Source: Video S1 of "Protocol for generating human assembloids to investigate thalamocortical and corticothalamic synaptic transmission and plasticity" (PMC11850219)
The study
The authors give a protocol for differentiating human induced pluripotent stem cells into thalamic and cortical organoids, fusing them into assembloids, and recording from these by whole-cell patch clamp.

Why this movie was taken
It demonstrates a handling step used for both organoid types. From day 40 to about day 90, organoids that grow beyond roughly 1200 µm in diameter are cut in half about once a week with fine clipper scissors under a stereomicroscope. The movie shows live organoids as pale bodies on a dark background, in a single view with no fluorescent marker. It appears to be a recording of a monitor, whose edge is seen in the last frame, so shifts of the whole view may come from the camera. The text does not say whether these organoids are thalamic or cortical, nor their age or cell line. No clock, frame interval or scale bar is given.

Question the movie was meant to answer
How are organoids handled and cut with the scissors, and what happens to their shape and position as this is done?

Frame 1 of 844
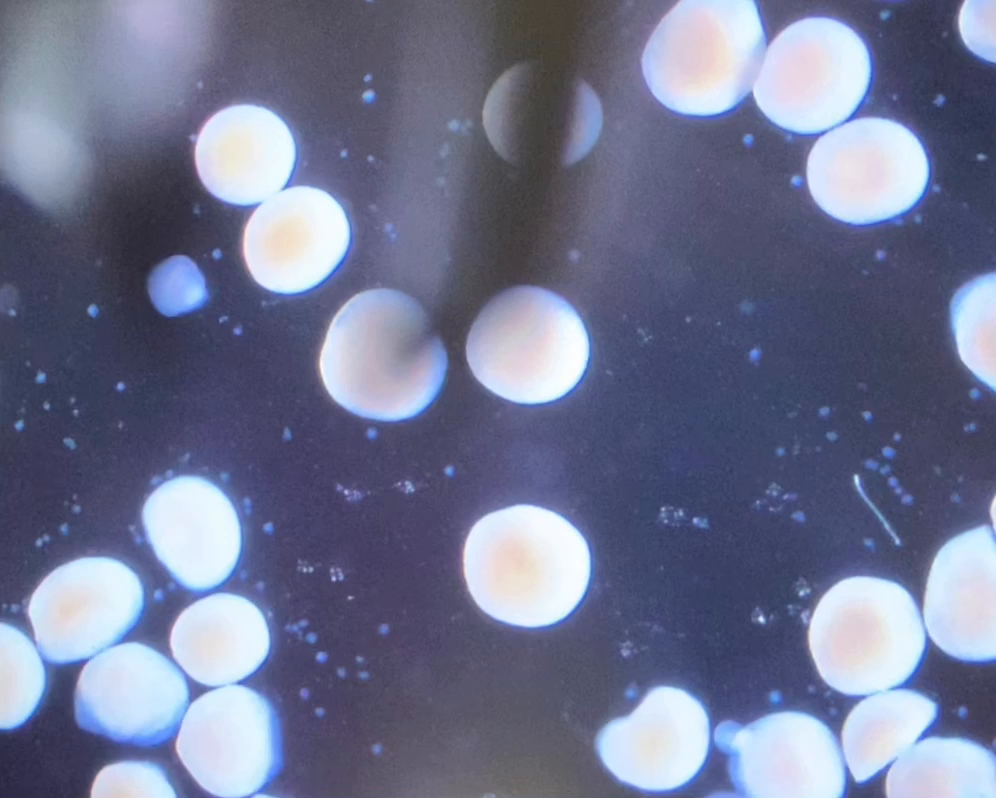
These are living human neural organoids, balls of tissue grown from induced pluripotent stem cells and, in this protocol, patterned toward either thalamus or cortex. At such ages, organoids typically contain dividing progenitors and the neurons they produce, held together by cell adhesion and matrix. They have no blood supply, so oxygen and nutrients arrive only by diffusion while the cells along the way consume them. In other brain organoids, growth beyond several hundred micrometres of depth leaves the core hypoxic and prone to cell death. Halving brings the interior close to the medium again, and the movie tests how the tissue takes that cut.

Most organoids here are intact and compact, with smooth, rounded outlines that suggest cohesive tissue under surface tension. Many have a differently tinted centre, which may be a denser or stressed core but could simply reflect thickness, so it doesn't prove necrosis. One piece near the lower right has a straight face and sharp corners, so it was probably cut recently and hasn't rounded up; a notched neighbour may be a cut piece or an irregular grower. The small particles are probably shed cells or tissue fragments. The out-of-focus scissors hang above the central organoids, and no cut is visible yet.

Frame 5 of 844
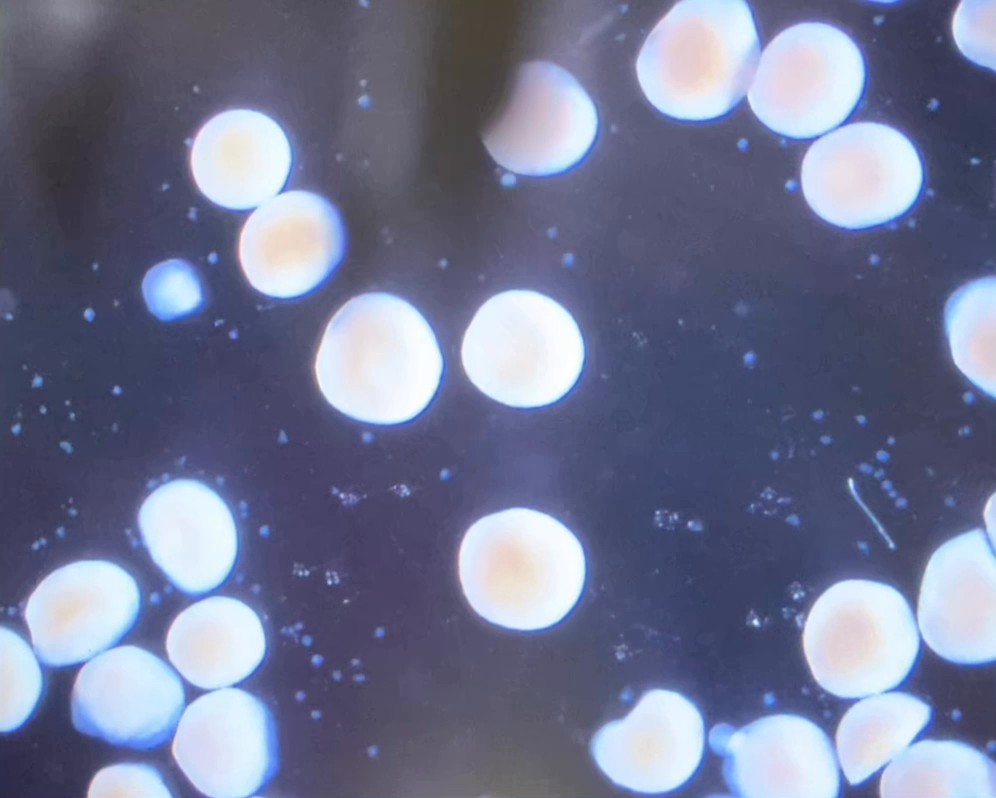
The organoids have not visibly changed: the tissue is still uncut and is not being pressed. As the scissors swing away, the two central organoids come into clear view with continuous, rounded margins. The dark wedge that seemed to bite into one of them was therefore the blade's shadow, not a wound. The organoid behind them is still partly hidden by the blade, so its missing side is not a cut face either.

These organoids appear pale because dense tissue scatters light. Once the shadow lifts, the more rounded of the central pair turns almost uniformly pale, so its earlier dusky tint came from shading and says nothing about its core. Centres that stay tinted in unshaded organoids remain ambiguous. Neighbours and loose particles shift together, as expected from camera movement. The straight-faced piece keeps its sharp corners, which is unsurprising because rounding by cell rearrangement generally takes hours or longer in other aggregates.

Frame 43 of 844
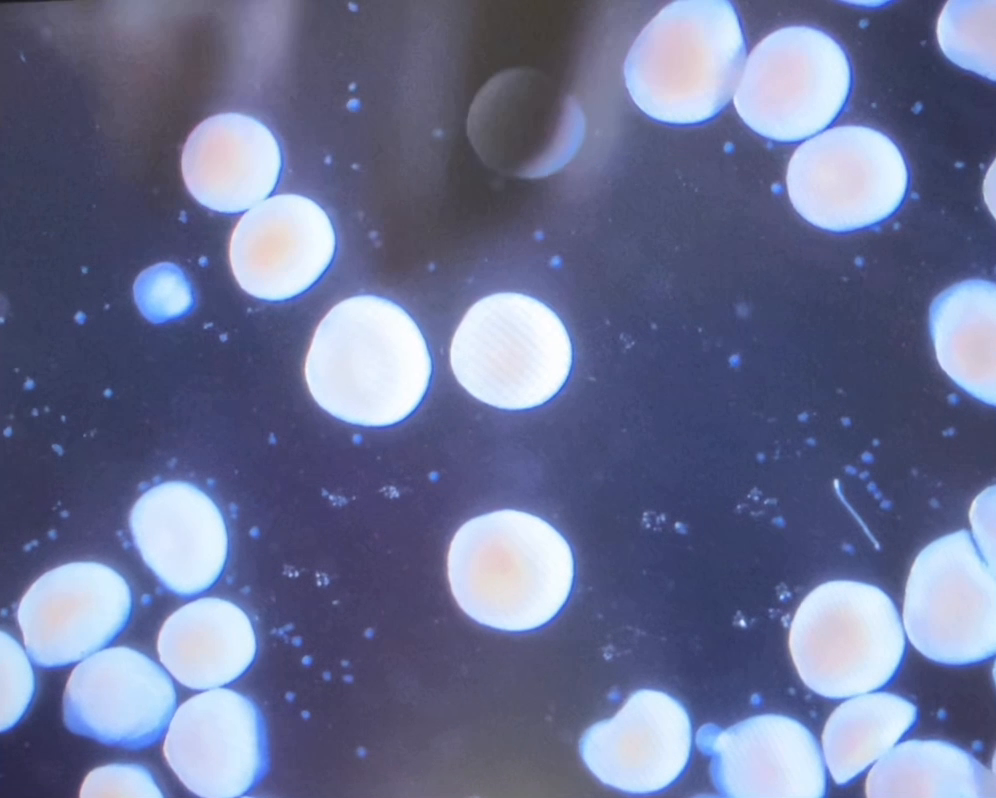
The organoids are still uncut and undisturbed, and they keep their shapes and spacing while the scissors swing away and return. The organoid previously hidden by the blade came fully into view with an intact, rounded margin, which confirms that no side was missing. It is now almost black except for a lit crescent, yet its whole outline remains, because its tissue only scatters light and the blade is blocking the lamp. This is shading, not sudden cell death.

The larger central organoid has also lost its tinted centre out of the shadow, and the centre of the upper organoid in the touching pair shifts in hue while the tissue stays still. Core physiology would not change this quickly, so these tints are even weaker evidence of hypoxia or necrosis.

Touching organoids still have distinct borders. In assembloid work, fusion generally takes days of cell adhesion and migration across the contact, so brief contact here need not mean joining.

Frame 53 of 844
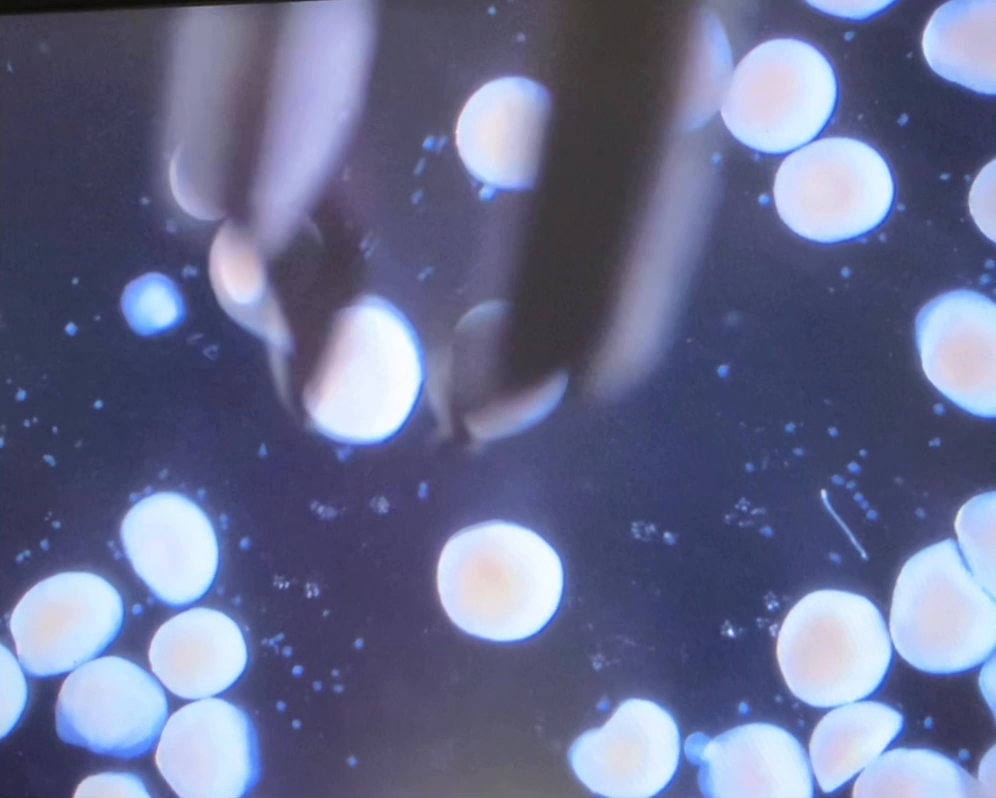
The larger central organoid is now flanked by the open scissor blades, probably positioned for cutting, but it is still whole. Its exposed margin remains smooth and convex, with no cleft, flattened face or released tissue, so there is no sign yet that the blades have overcome the cell adhesion and matrix holding it together. The dark, straight edge on one side is the blade and its shadow, not a cut face.

Relative to its undisturbed neighbours, this organoid has moved at most very slightly. Loose particles between the blades streak while those elsewhere stay sharp, so the tips have probably just entered the medium and stirred it; the heavier organoids, resting on the dish, resist that flow. Refraction at the disturbed surface could also shift their apparent position.

The neighbour beside the near blade looks like a narrow oval, probably from partial covering or reflection in the metal rather than squeezing. The smaller central organoid keeps a faint rounded outline in shadow, so it also appears uncut.

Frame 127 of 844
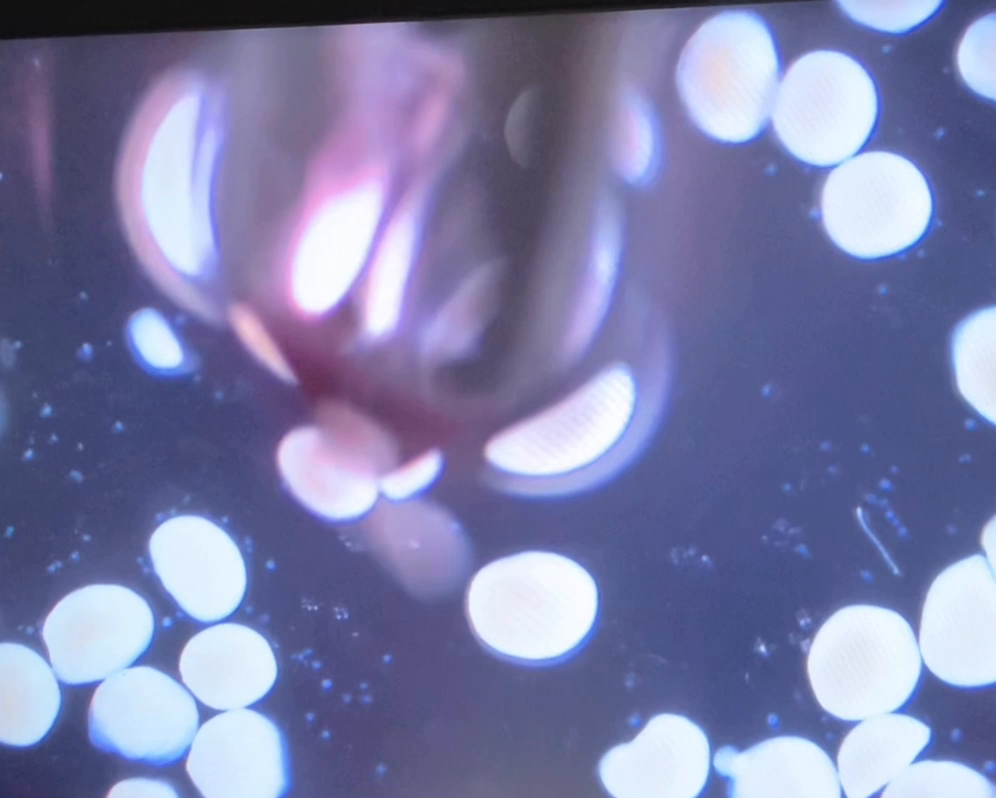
The larger central organoid is now being cut or squeezed by the closing blades. It first reappeared whole and rounded between them, confirming that its earlier straight edge was only shadow. It stayed almost in place as the tips came together across it, then abruptly became a displaced rounded lobe beside a small sliver. A see-through body lies toward the neighbouring organoid, probably the same tissue or a fragment in rapid motion, blended from two moments.

The shear has probably overcome cell–cell adhesion and matrix, but the blades hide any cut face, so complete separation is unproven. No obvious cloud of cells escapes, consistent with cohesive tissue tearing or slicing as a block.

The smaller central organoid's straight side still follows the blade, so it is not shown to be cut. Undisturbed organoids keep their arrangement, while tinted centres fade across the dish together: a brightness change, not recovery of hypoxic cores. Ovals near the scissors probably reflect refraction at the bent liquid surface.

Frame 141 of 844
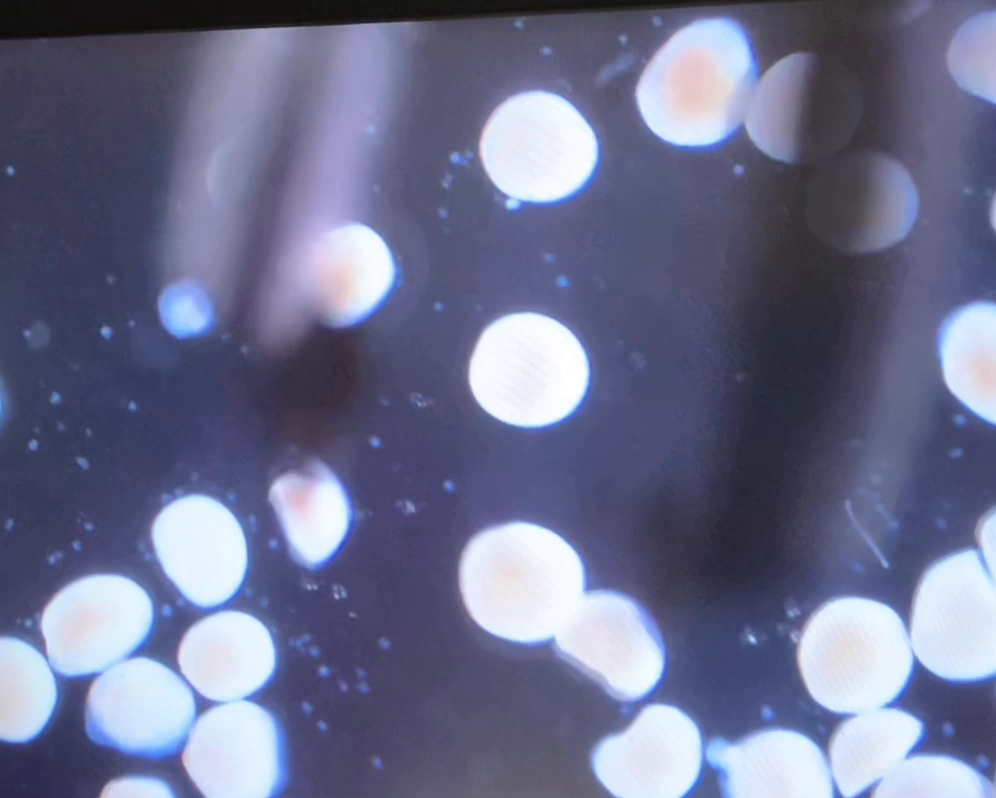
The larger central organoid has almost certainly been divided. As the blades open, one tissue block shoots toward the neighbouring organoid, passes over or around it and comes to rest against its far side, while a pointed wedge stays near the left blade tip. This supports reading the earlier see-through body as moving tissue, and resolves the doubt about separation.

The travelling block keeps its elongated shape with a fairly straight edge, probably the cut face, so adhesion and matrix still hold its cells together despite the shear and flow. No cell cloud is obvious. Cells along the cut are probably torn, while formerly interior tissue now lies nearer oxygenated medium; neither effect is visible here. Neither piece has rounded up.

The smaller central organoid and the one behind it reappear whole and round, so they were only hidden or distorted. The rounded body beside the left blade is ambiguous: an uncut organoid or another fragment.

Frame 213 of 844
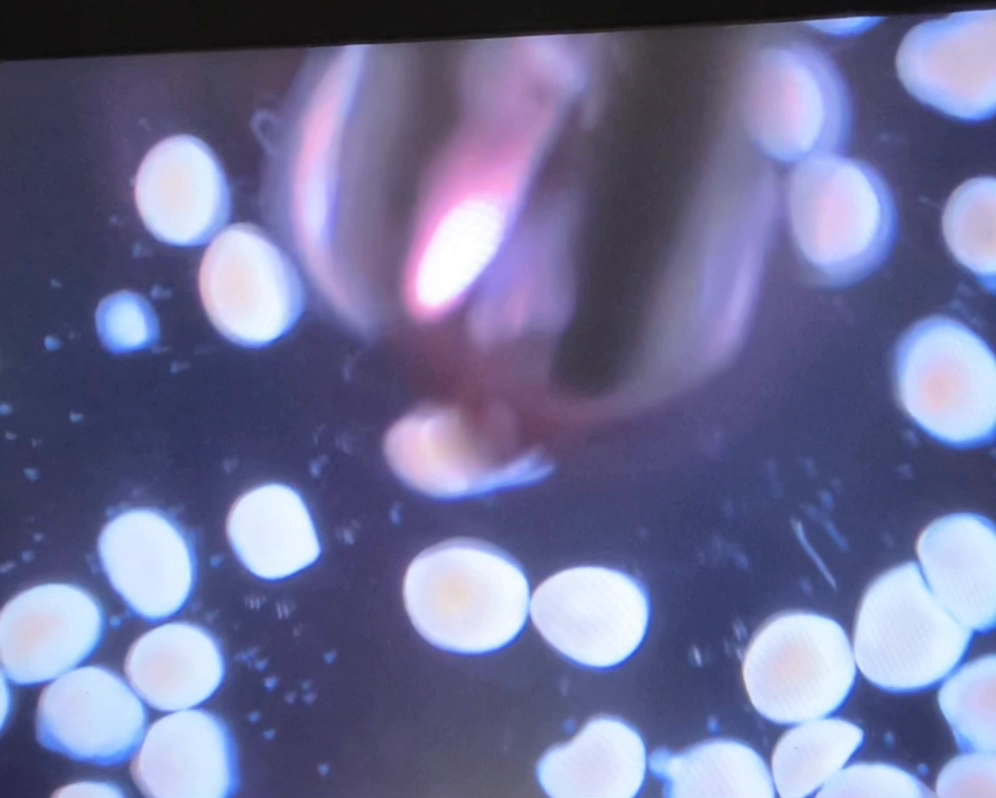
The smaller central organoid is now being squeezed or cut. The blade tips first nudge it about half its width toward the pair below, whole and convex, so it was resting loosely on the dish. It is then held between the open blades, and as they close it becomes a curved lobe with a drawn-out tip. The pointed end is probably tissue stretching before its adhesions and matrix fail, but blur and blade hide any cut face, so separation is unproven.

Both halves of the first organoid stay compact. The wedge, clear of the blade, is a larger block with flat faces and corners, so it had been partly hidden. The travelling half now looks egg-shaped; it probably rolled, since cell rearrangement would take far longer, so my elongated outline was partly motion or viewing angle. It pivots around its neighbour, showing no firm attachment yet.

The ambiguous body beside the left blade proves to be a whole, rounded organoid. Other organoids squashed near the scissors are probably distorted by the liquid surface.

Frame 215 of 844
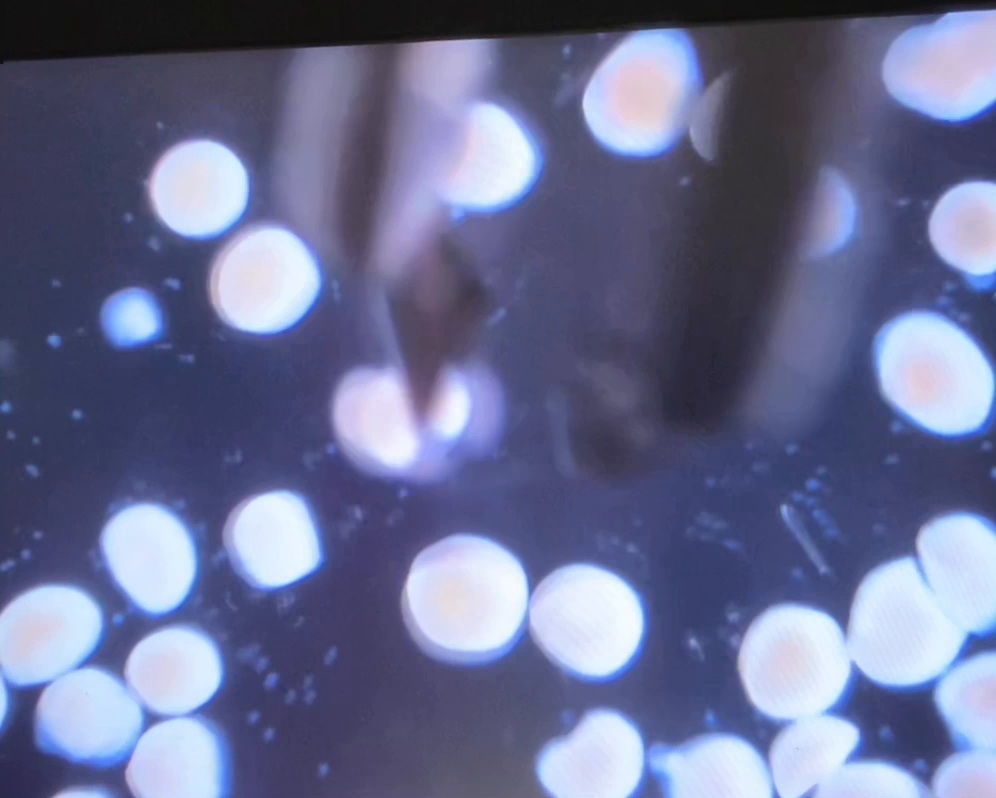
The smaller central organoid has been released from the closed blades, but whether it is in two pieces is still unclear. As the scissors spring open, its tissue shifts with the near blade and lies under that tip as a large lobe on one side and a smaller bright patch on the other. These could be two halves, or one body with the blade across it; the pale halo around the patch is probably motion blended between moments. The drawn-out tip is gone, so the tissue may have recoiled elastically, or the tip was partly distortion by the liquid surface. No cell cloud is obvious, so most cells still hold together.

Nearby organoids that looked like narrow ovals are round again within two frames, which supports optical distortion rather than squeezing. The travelling half of the first organoid also looks rounder, but that is far too fast for cell rearrangement; refraction or rolling is likelier. It remains beside its neighbour.

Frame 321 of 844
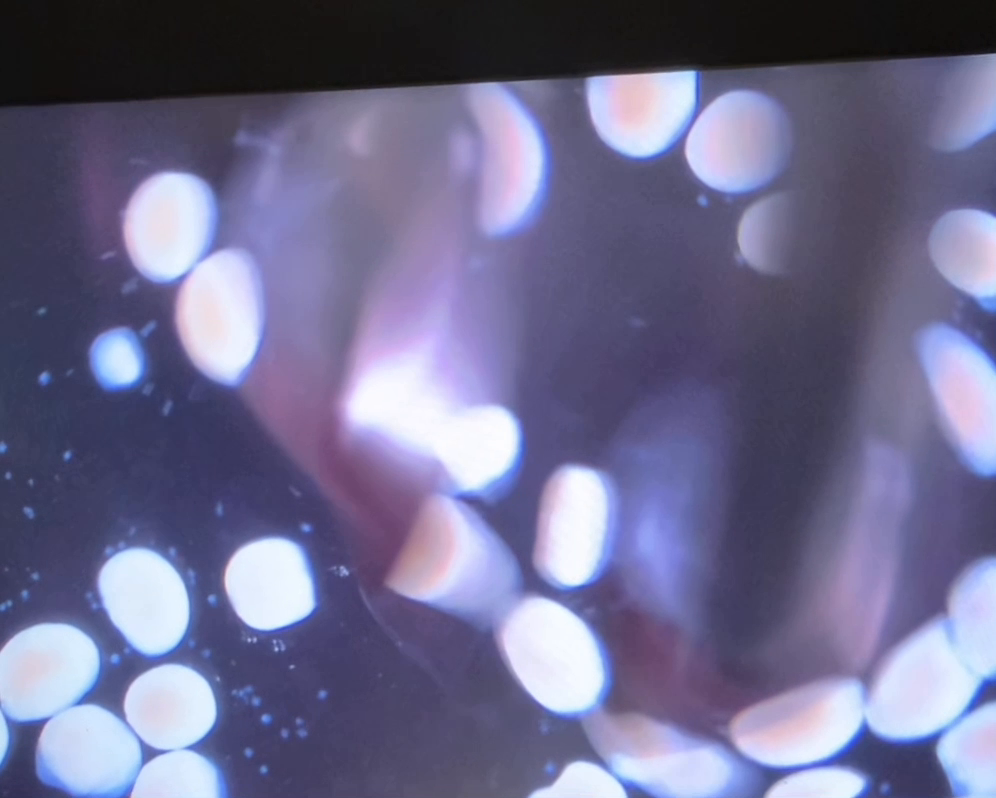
The smaller central organoid has now been divided, but apparently only at a second bite. After the first, it lay clear of the blade as a single body with two lobes and a deep cleft. The lobes kept together as it shifted, so a bridge of uncut tissue, or perhaps just sticky cut faces, still held them. The blades then closed on it again, and two compact pieces came apart, ending on either side of a blade tip. One has a fairly straight side, probably its cut face, and the angular half of the first organoid keeps its corners. Neither shows rounding or an obvious cell cloud, so adhesion and matrix away from the cut still hold.

The left tip now slides between the first organoid's travelling half and the uncut organoid touching it. That organoid was round just before, so its truncated outline is probably blade cover, reflection and surface distortion; no cut there is proven, although its blurred edge suggests that it is being drawn away. The other blade has swept into the group around the straight-faced piece, where an uncut organoid smears out of its place, pushed rather than cut.

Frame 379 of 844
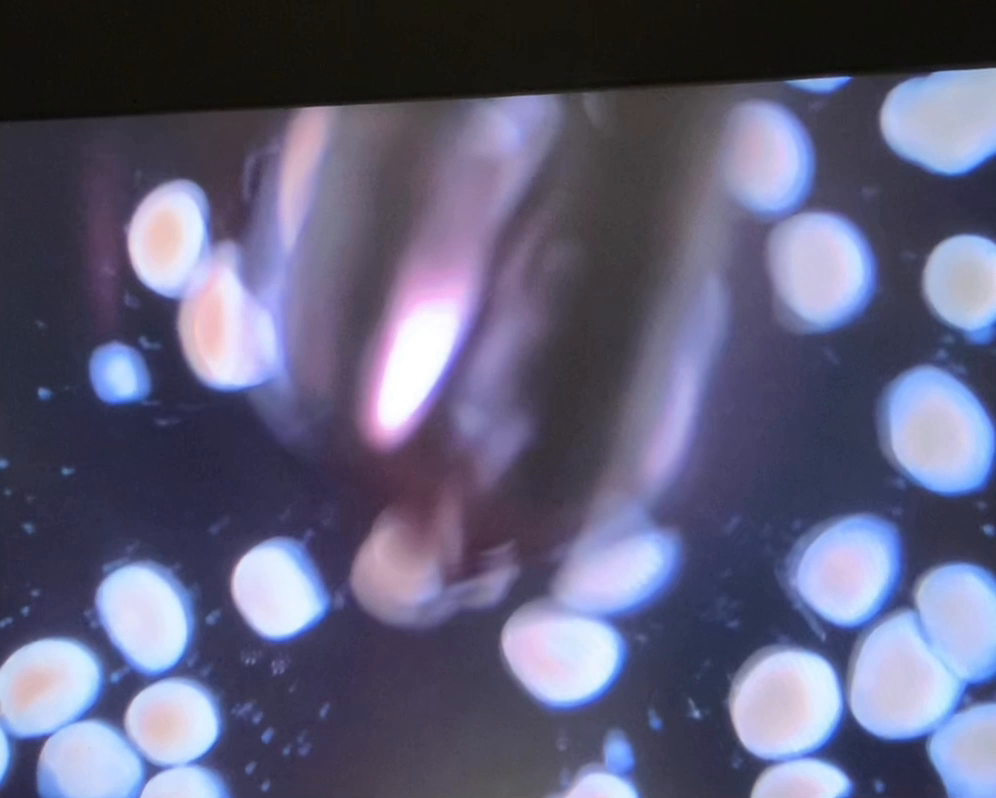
Another central organoid, the one that looked truncated earlier, is now being squeezed or cut. When the scissors briefly withdrew it was whole and round with a tinted centre, and about one diameter from where it had touched the first organoid's travelling half. The blade had parted the two with no strand between them, so their contact was loose. The organoid then sat almost still as the blades closed and became a lobe with a thin spike and a curved sliver across the metal. These could be stretched tissue or reflections, so separation is unproven.

The rounded body resting above it is one of the smaller central organoid's halves. It turned narrow and notched as the blades approached, then disappeared from view; such outlines have reversed before, so this doesn't show a cut.

Meanwhile the uncut organoid pushed out by the other blade streaked across the dish and settled, still rounded, beside the far cluster. The small translucent bud at its edge stayed behind as a free body, so the bud was weakly attached or only leaning against it. No cell cloud is obvious.

